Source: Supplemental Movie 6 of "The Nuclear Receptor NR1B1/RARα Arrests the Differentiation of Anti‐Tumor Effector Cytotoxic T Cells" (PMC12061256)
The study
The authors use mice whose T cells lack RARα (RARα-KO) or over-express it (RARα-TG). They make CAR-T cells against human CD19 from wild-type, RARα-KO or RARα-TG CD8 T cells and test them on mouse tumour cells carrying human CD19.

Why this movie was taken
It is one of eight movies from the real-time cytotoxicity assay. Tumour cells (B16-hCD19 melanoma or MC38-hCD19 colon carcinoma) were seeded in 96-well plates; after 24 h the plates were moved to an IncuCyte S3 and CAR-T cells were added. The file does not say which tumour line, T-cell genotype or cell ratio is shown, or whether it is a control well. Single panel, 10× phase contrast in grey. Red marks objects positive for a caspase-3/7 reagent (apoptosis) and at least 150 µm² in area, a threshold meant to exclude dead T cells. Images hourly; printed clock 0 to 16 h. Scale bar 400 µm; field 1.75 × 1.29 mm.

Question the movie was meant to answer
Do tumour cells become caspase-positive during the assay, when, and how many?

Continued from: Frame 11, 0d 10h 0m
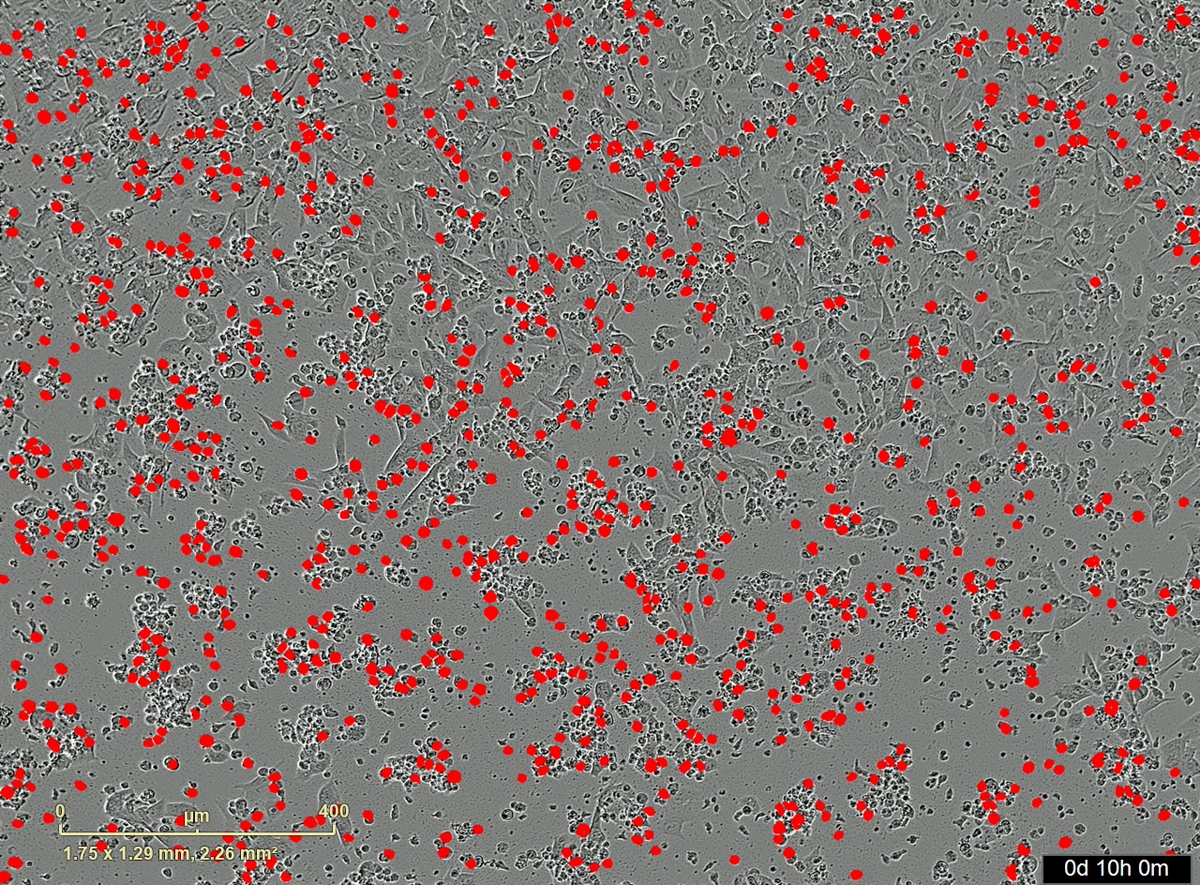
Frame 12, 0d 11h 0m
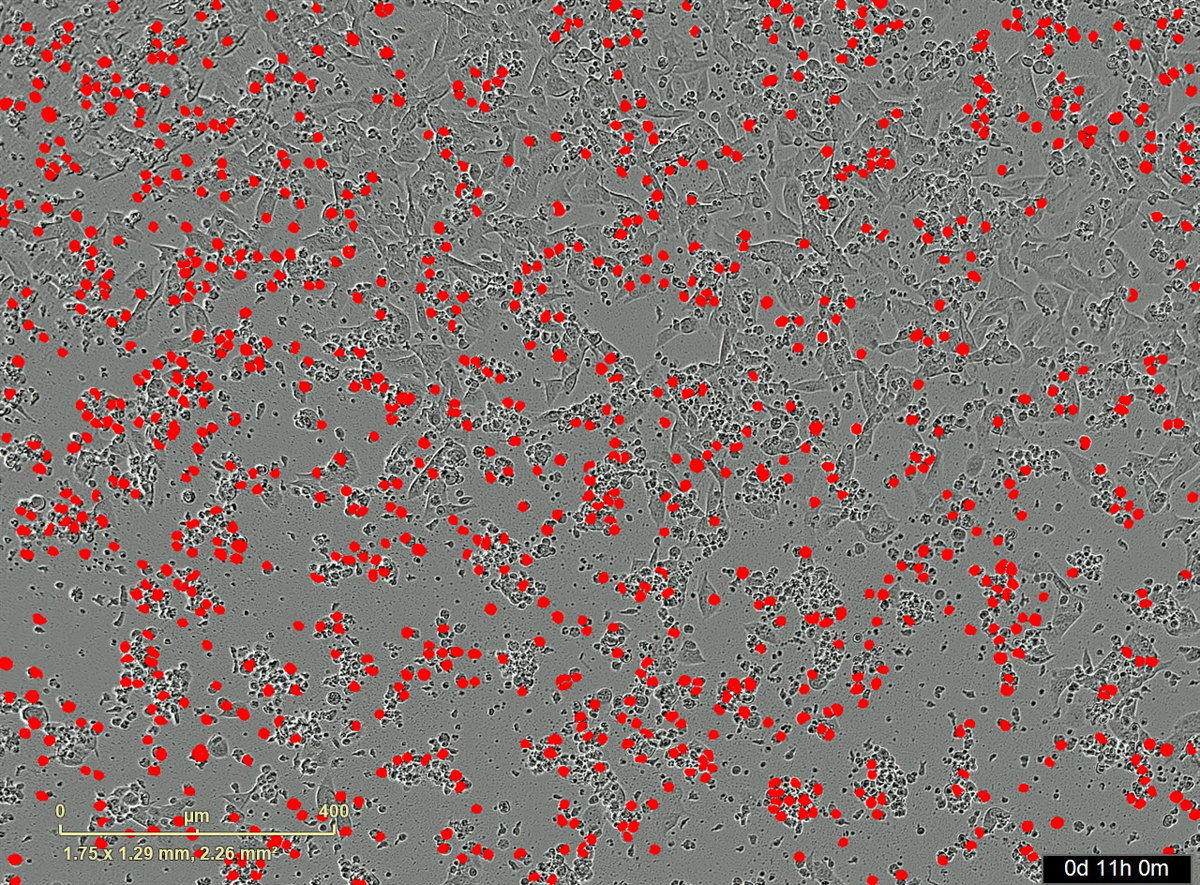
The CAR-T attack still makes net progress: the caspase-positive total rises from about 840 to about 900, a smaller step than before, while signals are gained and lost locally. One compact clump in the opened area goes from about ten marked objects to about twenty, as some neighbouring clumps change little. Each object is about the size of a tumour nucleus, so several dying targets held in one clump could explain this; fragments and touching dead T cells may add to it.

The reverse happens beside a broad tumour cell in the thinning layer. It had about six marked objects packed against it; most are gone, yet a well-spread cell with a clear nucleus is still attached there among T cells. Those signals were therefore probably from dying neighbours or T cells, not from this survivor.

Elsewhere damage progresses: a group of long spindle cells is reduced to one short, isolated cell beside a T-cell clump, fitting retraction and detachment. The dense layer still holds many spread cells, so killing remains incomplete.

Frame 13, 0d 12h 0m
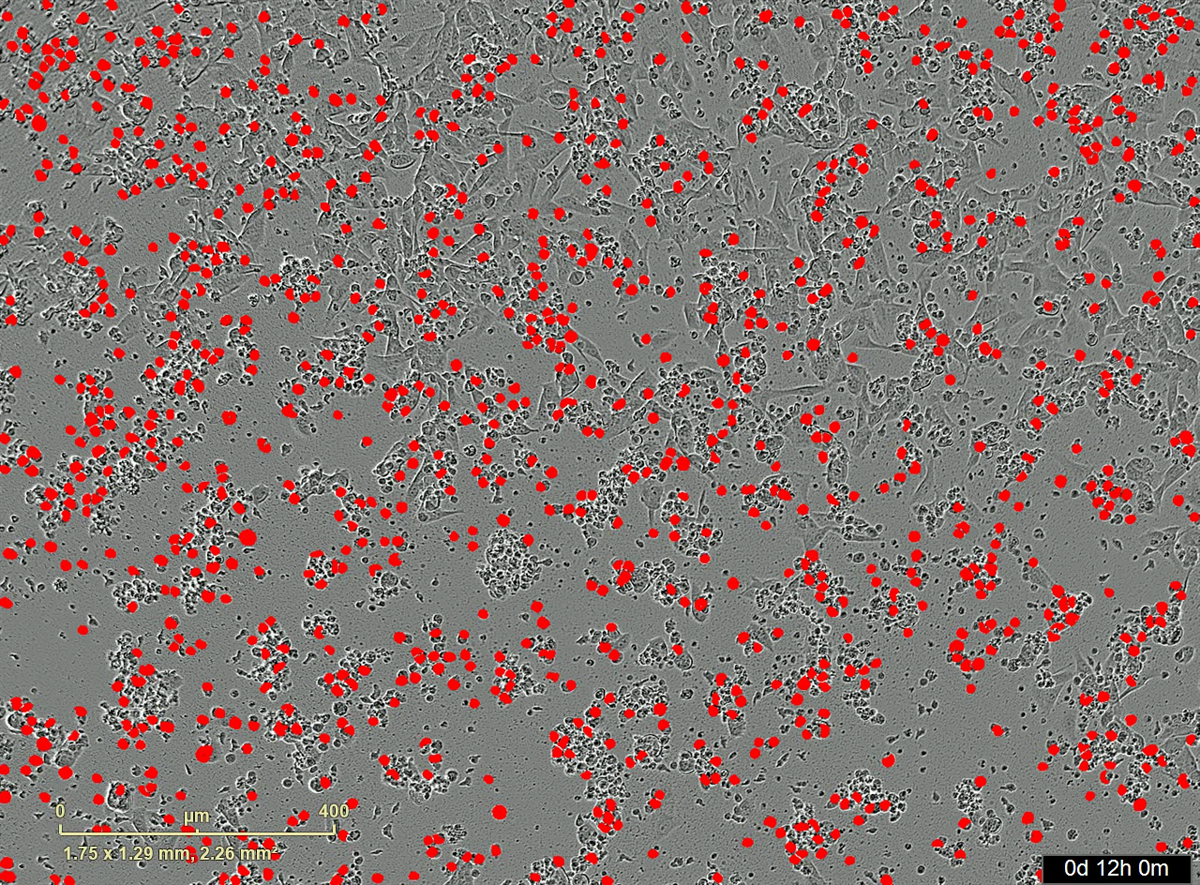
The CAR-T attack is now making most of its gains in the dense layer: the caspase-positive total rises from about 900 to about 965, and roughly three-quarters of the increase lies in the denser half of the field. There the surviving tumour cells look narrower and more separated, with T-cell clumps between them. In the opened half the count barely grows, fitting a shortage of live targets there and supporting the suggestion that killing is shifting toward remaining ones.

Meanwhile, the T-cell clumps reorganise. A marked, column-like chain in the opened area appears to split into two clumps, and the broad tumour cell beside it is no longer recognisable. A compact, grainy mass nearby may be its remnant. Elsewhere, a large round clump in the opened area is almost unmarked, so clustering does not by itself mean current caspase activity. It could contain mostly living T cells, or dead targets that have lost signal.

Clumps move too much between hourly images for every match to be secure. Attached spindle-shaped cells still persist, even near marked clumps, so clearance remains incomplete.

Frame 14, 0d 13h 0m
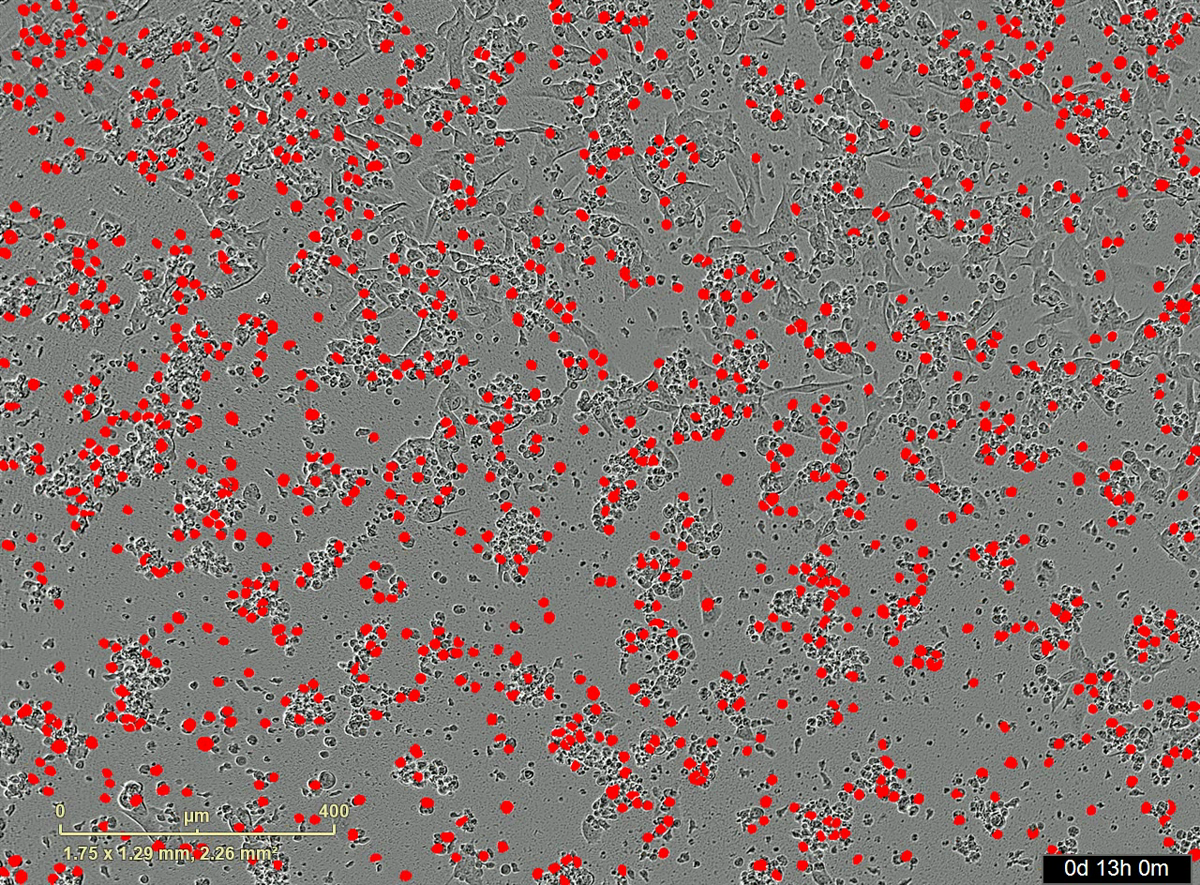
The CAR-T attack shows no net gain in caspase-positive objects this hour: the total stays near 960, while tumour cells keep losing attachment. Where the thinning layer meets the opened area, a group of spindle-shaped tumour cells pulls in. One now looks like a large, rounded, grainy cell trailing a thin process, probably a retraction fibre, and it is not clearly marked itself. This again fits shape collapse before detectable caspase activity, or without it.

The large round clump that was almost unmarked shifts slightly and now has about ten marked objects, mostly around its rim. It was therefore not simply spent: cells at its edge have probably become caspase-positive, or marked cells have joined it. Nearby, about six marked objects ring a rounded cell that had only a few beside it. One nucleus cannot give six signals, so most must come from other dying cells or fragments gathered around it.

Spread tumour cells still survive in the dense layer, now more broken up by T-cell clumps.

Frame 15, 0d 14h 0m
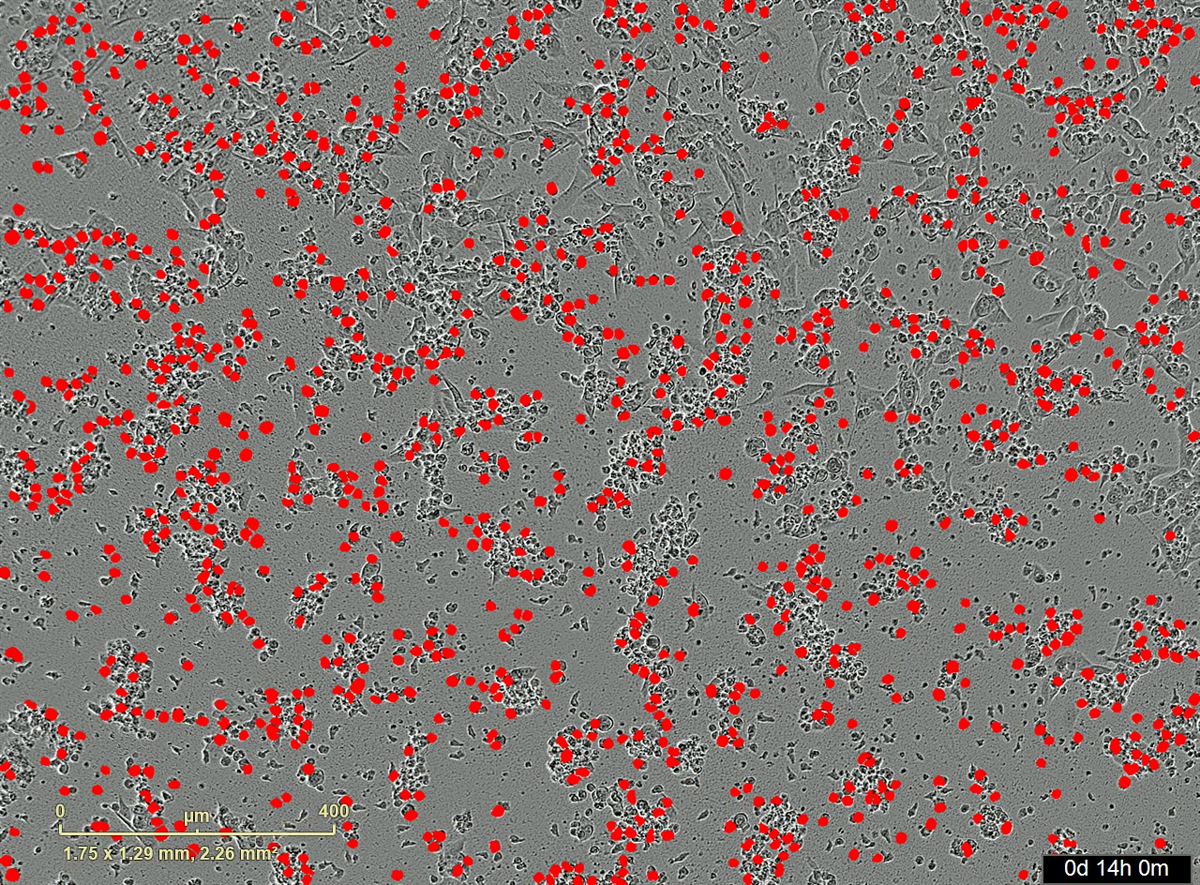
The CAR-T attack gains ground again, mostly in the dense layer: the caspase-positive total rises from about 960 to about 1,020, with some two-thirds of the increase in the denser half of the field, while T-cell clumps join up. In the opened area, four or so neighbouring clumps are drawn into one irregular chain, and two near the middle of the field form a column. Adhesion between T cells and dying targets, together with T-cell crawling, could do this, though loose clumps may also drift together. Joining can raise local signal density without new deaths.

The large, rounded, grainy tumour cell that trailed a thin process is no longer recognisable; a compact clump of small cells fills its place with the spread cells around it mostly gone. This fits collapse followed by disintegration or detachment. The cell ringed by about six marked objects now has about four beside a more elongated body, so those signals were probably not its own.

Attached, spread tumour cells still persist in the dense layer, so clearance remains incomplete.

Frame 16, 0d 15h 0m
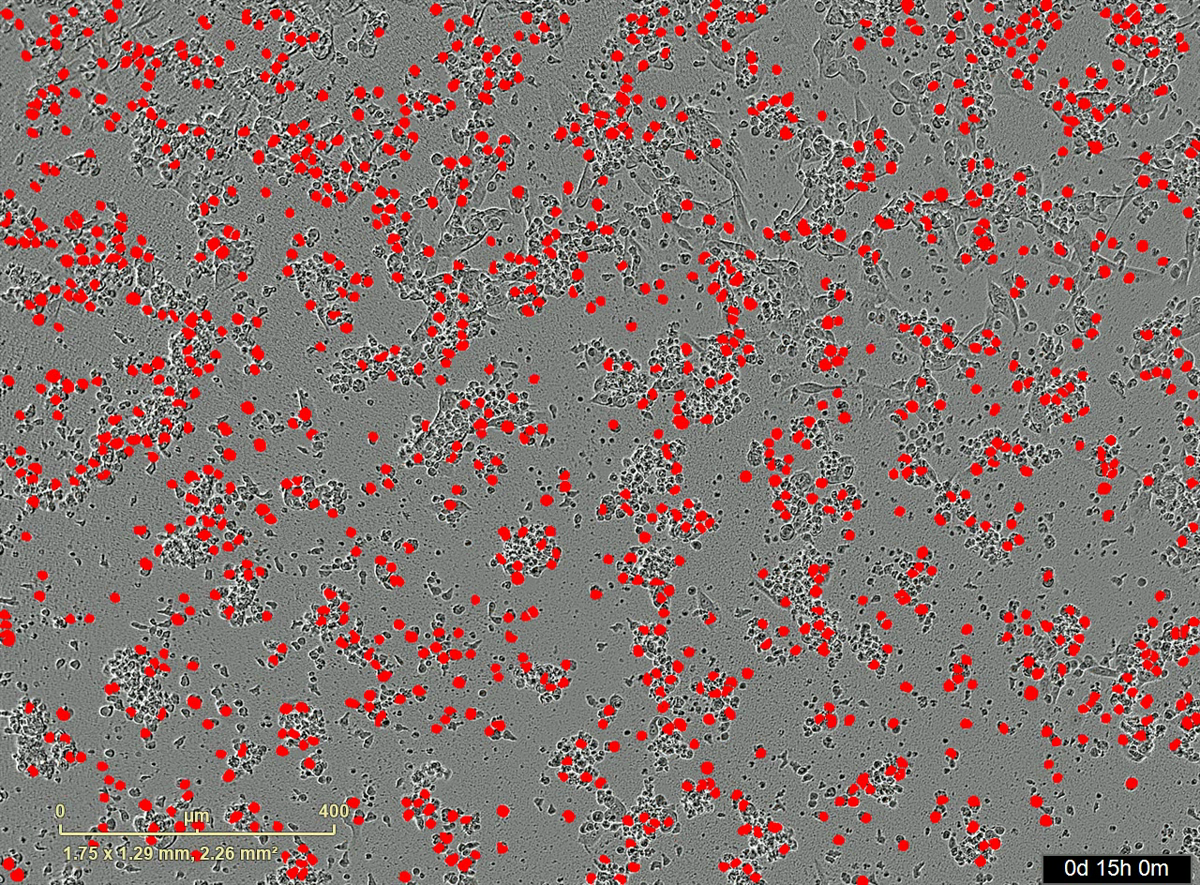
The CAR-T attack shows no net gain this hour, with the caspase-positive total near 1,015, because a small rise in the denser half of the field is offset by a small fall in the opened half. At the same time the remaining tumour–T-cell assemblies pull inward. Beside the opened area, a band of spread tumour cells with a row of marked objects along its edge becomes a denser, heavily marked patch. A loose cluster further in goes from about fifteen marked objects to roughly half as many in a tight, rounded clump. Losing tumour attachments while T cells keep adhering would draw such groups together; active T-cell crawling probably helps.

Compaction need not mean fewer dying cells: marked cells may overlap, leave or lose signal. Another loose group near the middle of the field also rounds up but keeps over ten marked objects, mostly at its rim.

At the edge of the dense layer, spindle-shaped tumour cells shorten into a broad mass crowded with T cells, few of it marked, again showing shape collapse without matching caspase signal. Spread tumour cells persist in the dense layer, so clearance remains incomplete.

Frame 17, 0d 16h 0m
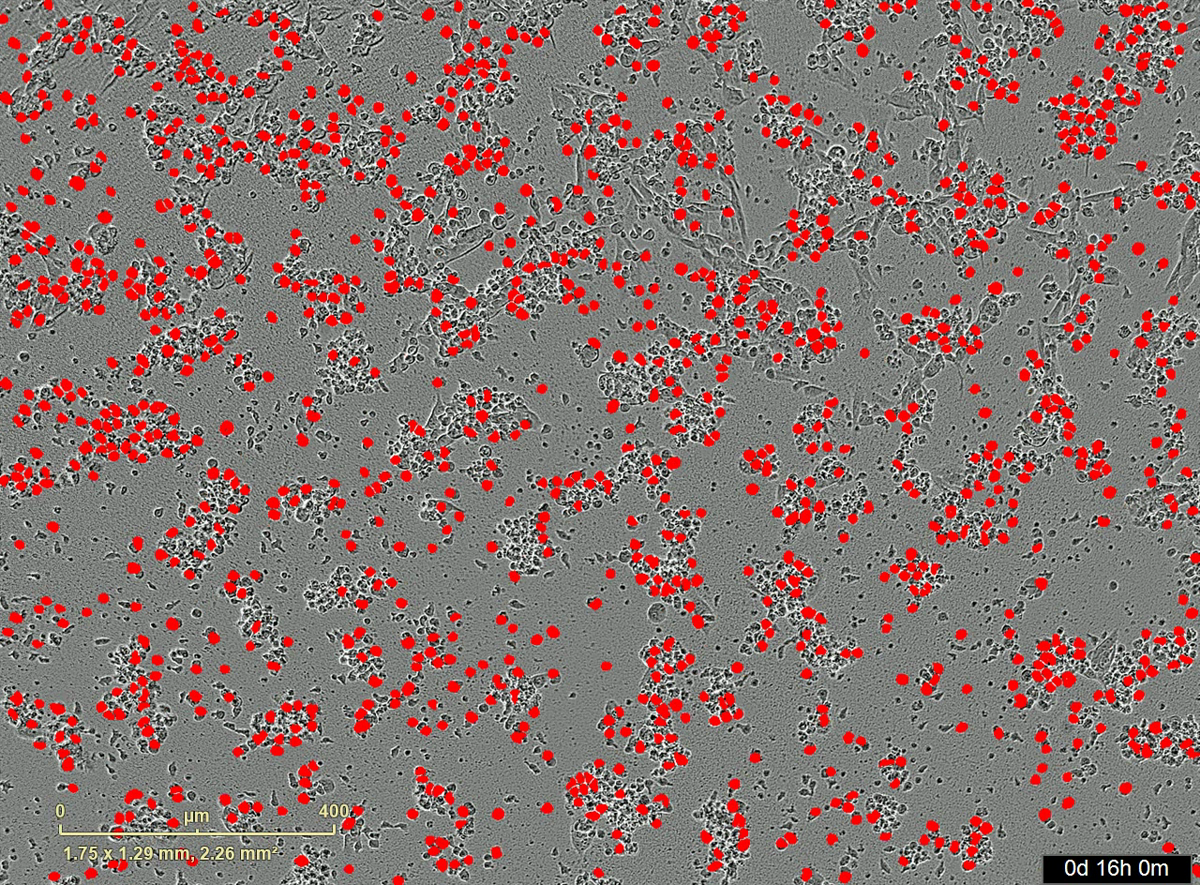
The CAR-T attack ends the recording still gaining, with the caspase-positive total rising from about 1,015 to about 1,100 and turnover continuing within clumps. Toward the edge of the opened area, three compacting clumps each go from roughly five to ten marked objects to about a dozen or more. A loose, ring-like group between them instead separates into several tight clumps. Local adhesion probably gathers dying cells and T cells together once tumour attachments fail, so some of this enrichment may be regrouping rather than new death.

A large, round, grainy cell now stands alone and unmarked beside one clump, possibly a detached or swelling tumour cell, again suggesting damage the reporter misses. Attached spindle-shaped tumour cells still persist next to marked clumps.

Caspase activation therefore rose above background by 3 h, climbed fastest from about 5 to 8 h, then slowed without reaching a lasting plateau. The opened half of the field nearly levelled off after 11 h while the dense half kept rising. The count is not a tally of tumour-cell deaths. The well without visible T cells (Movie 5) ends with fewer than five marked objects, so the effect goes with the T cells, but without a CD19-negative target or CAR-negative T cells, CAR dependence remains an inference.

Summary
CAR-T cells recognise CD19 on tumour cells and, as known from other work, deliver granzymes that activate caspase-3/7. In this movie, attached tumour cells form a nearly continuous layer with no caspase-positive objects at 0 h. By 1 h, small cells, almost certainly the added T cells, cover the layer, and about 18 objects are marked, no more than in a companion well without visible T cells (Movie 5, about 30). The count reaches nearly 70 at 3 h, about 250 at 5 h, 515 at 7 h and 665 at 8 h. It then rises more slowly, to about 840 at 10 h, 965 at 12 h and 1,100 at 16 h.

Meanwhile T cells gather into clumps, and tumour cells retract, round up and detach. The loose part of the layer opens first, and its count nearly levels off, at about 500–560, after 11 h. The dense part holds longer, then breaks up between 10 and 16 h as its count rises from about 375 to 560. At the end, mostly strands and small groups of spread tumour cells remain among compact clumps of T cells and dying cells. The slowing probably reflects fewer live targets and loss of old signals against continuing new deaths.

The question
The movie answers the question partly. Caspase-positive objects clearly appear: none at 0 h, a background-level 18 at 1 h, a clear excess by 3 h, the steepest rise from 5 to 8 h, and a slower rise to about 1,100 at 16 h (compare 0, 3, 8 and 16 h). In the well without visible T cells, marked objects fall from about 30 to fewer than five while the layer fills in. Substantial T-cell-associated tumour death is therefore very likely.

How many tumour cells became positive is not answered. Marked objects average about 16 µm, which suits a tumour nucleus or shrunken tumour cell, but the area cut-off sets a lower limit, so touching dead T cells or fragments may count. Signals also disappear, so the total is not cumulative. Hourly images blur onset. CAR dependence would need CD19-negative targets or CAR-negative T cells, and with the genotype unlabelled no RARα effect can be judged.

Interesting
1. Marked objects nearly level off in the opened region after 11 h while they keep rising in the dense region. Exhaustion of nearby targets, with killing moving to the remaining layer, or faster signal loss in the opened area could explain this. The regional difference is clear; its cause is uncertain. In a companion well with more T cells (Movie 7), the count peaks near 1,350 at 8 h and falls to about 850 by 16 h, so signal loss can outrun new death. Labelled tumour nuclei, a membrane-integrity dye and caspase inhibition would separate these routes and explain the large, rounded, unmarked cells.

2. T cells form clumps that merge and tighten, often with marked objects at the rim. Clumping could concentrate killing, as in other work where several T-cell hits add up to kill a tumour cell (PMC8410835), or trap T cells away from remaining targets. Clumping is certain, its function a guess. Labelled T cells, LFA-1 blockade and CD19-negative targets would test it.

3. The dense region loses its cells later, and some spread cells survive beside clumps. A lower T-cell-to-target ratio, stronger attachment, low CD19 or granzyme resistance could explain this. The delay is clear, but one field cannot identify the cause. Seeding tumour cells at graded densities, then staining survivors for CD19 and challenging them again, would help.

